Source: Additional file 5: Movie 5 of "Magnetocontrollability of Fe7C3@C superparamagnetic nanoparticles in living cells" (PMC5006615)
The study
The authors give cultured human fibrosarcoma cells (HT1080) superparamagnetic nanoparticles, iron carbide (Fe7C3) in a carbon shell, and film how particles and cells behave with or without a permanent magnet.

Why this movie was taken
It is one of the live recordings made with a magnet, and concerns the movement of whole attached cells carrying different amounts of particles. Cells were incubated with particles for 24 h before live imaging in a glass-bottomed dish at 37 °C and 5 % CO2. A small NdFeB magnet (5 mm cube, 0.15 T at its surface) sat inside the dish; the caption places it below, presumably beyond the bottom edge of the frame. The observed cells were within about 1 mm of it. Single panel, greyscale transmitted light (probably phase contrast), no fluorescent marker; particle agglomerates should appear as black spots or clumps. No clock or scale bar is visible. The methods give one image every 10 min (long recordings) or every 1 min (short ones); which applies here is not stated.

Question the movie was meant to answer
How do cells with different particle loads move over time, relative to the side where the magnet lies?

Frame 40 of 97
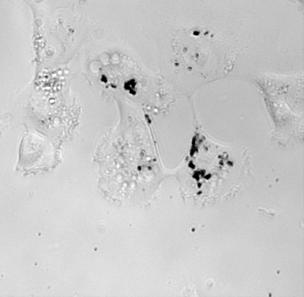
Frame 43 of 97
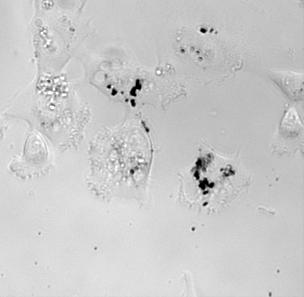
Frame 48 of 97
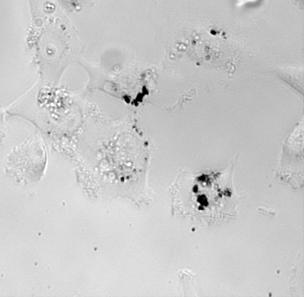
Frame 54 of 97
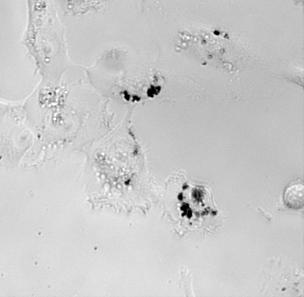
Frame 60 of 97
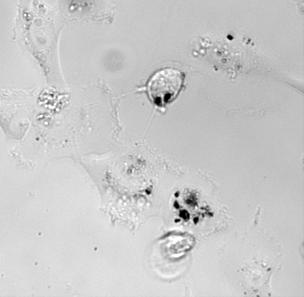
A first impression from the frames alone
Dark compartments line up along whichever cell edge is taut, not only the magnet-facing one. Seen: at 39-50 a few compartments are strung like beads along the straight, then bowed, edge facing sideways. At 77-97 a longer row hugs the concave magnet-side edge and keeps to it as the arch deepens and shifts slightly away from the magnet. Established: concave free edges between adhesions usually carry contractile actomyosin arcs, and vesicles can be excluded from protrusive zones or follow microtubules along such edges. Inference: the late row, which looks like magnetic settling, may be tension-guided cargo placement. The early sideways-facing row favours this, because the magnet does not explain its direction. Pull and edge could also act together, with the pull pressing cargo against a stiff arc.

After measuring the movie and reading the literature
Particle row met a retracting edge, then left
In one cancer cell, dark particle-filled spots twice lined up beside a smooth cell edge, but the longer row existed before the edge pulled back to it and later separated from it, so edge tension is not shown to have placed it; the cause was not tested.

No test of cause was possible: nothing was stained or perturbed, tension was not measured, and distance to the nucleus was not measured. What follows is one cell with two row episodes, plus a few cells in other movies.

The rows are seen. Early, 11 of 41 strong dark bodies (frames 41, 44, 47 together) lie within 4 px of the right edge, against about 6 % at random; looser thresholds give 11 of 59 and 14 of 81. Most bodies are thus not there, and the same bodies are counted repeatedly. By eye, the upper ones come from a group in the trailing neck. That edge bows outwards once its bridge to the heavy cell parts. Drift is negligible.

The late row speaks against edge placement (1 of 1 row). At 62-70 it is already an arc, with a median 16-22 px between it and the lower edge, though its right end came within 7 px. The gap shrinks to about 3 px at 77-82 and reopens to 10.5 px by 97. The row first moves 15 px towards the magnet, as settling would predict, then 21 px away. Four other smooth edges of this cell carry no strong bodies; at looser thresholds three of the four show one to three faint ones.

The magnet is not necessary for cargo near edges. In magnet-free Movie 2, 15 of 48 detections in one cell lie within 5 px of one edge and 2 of 48 of the other, while 31 are near neither. In a daughter cell 18 of 23 lie within 9 px of its concave edge. A third cell has a concave edge with no dark row. In Movie 4, one cell has clumps near a magnet-far edge. So the first reader was right that rows are not confined to magnet-facing edges. The specific argument from the early row is weaker, because that row runs near-parallel to the assumed pull, the direction in which clumps elongate and magnetic endosomes chain.

My reading (about 60 %) is perinuclear and neck cargo, biased by the magnet and temporarily met by a retracting edge. Fig. 5 of the paper shows a perinuclear ring without a magnet and magnet-side clusters with one. That the nucleus sets this arc is inference.

The paper reports magnet-side accumulation disturbed by motility, not edge rows. The nearest paper opened describes lysosomes near the actin bundle of concave MDCK edges. What is left as new is small: temporary edge contact of particle cargo in single fibrosarcoma cells. Low interest.

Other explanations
1. Tension-guided placement as main cause: about 15 %. For: rows by concave edges in magnet-free Movie 2 (2 of 3 cells examined) and in Movie 4 (1 cell); published lysosomes at concave edges. Against: the late row precedes and leaves its edge; other smooth edges lack strong bodies. Tension itself: not tested.

2. Pure magnetic settling against a wall: about 10 %. For: magnet-side row that moved 15 px towards the magnet at 62-79. Against: it then moved about 21 px away from the magnet while the gap to the wall grew; Movie 2 has rows without a magnet.

3. Field-aligned chaining, contributing to the early row only: about 25 %. For: near-parallel to the pull; clumps elongate along field lines; magnetic endosomes form chains. Against: bodies are spaced and follow the curved edge; similar beads without a magnet. Local field direction not known.

4. Bodies on the outer surface or retraction fibres: about 10 %, not testable here.

Rivals 3 and 4 concern parts of the pattern, so figures do not sum to 100.

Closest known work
PMC12527913 (opened at passages) is nearest: in MDCK gaps lysosomes lie close to the actin bundle at concave edges and are more dispersed at convex ones. Same: cargo by concave edges without a magnet. Differs: epithelial sheets, stained lysosomes. Left as new: only that single fibrosarcoma cells with particle cargo show temporary edge contact, in a handful of cells.

PMC5006615 (source, opened): same cells; magnet-side and perinuclear accumulation; edge curvature not discussed.

PMC2850365 (opened at passages): magnetic endosomes form chains of two to eight in a field. Same: magnetic cargo in lines. Differs: lines set by the field, not an edge.

PMC9884284 (abstract only): lysosome positioning on micropatterns. PMC10482382 (abstract only): actin cables at concave fronts; not about cargo.

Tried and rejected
Drift and repeated frames. Spot threshold 0.04 for bare edges: it gave 2-4 hits per frame at edges I call bare, probably the edge's own dark line, so 0.05-0.10 were used, which was a choice made after seeing the result. 'Only magnet-facing edges' (against). 'Whichever edge is taut' (against). Movie 6 as a cytoskeleton test: unusable. Searches on rear-edge accumulation and actin arcs gave nothing closer.

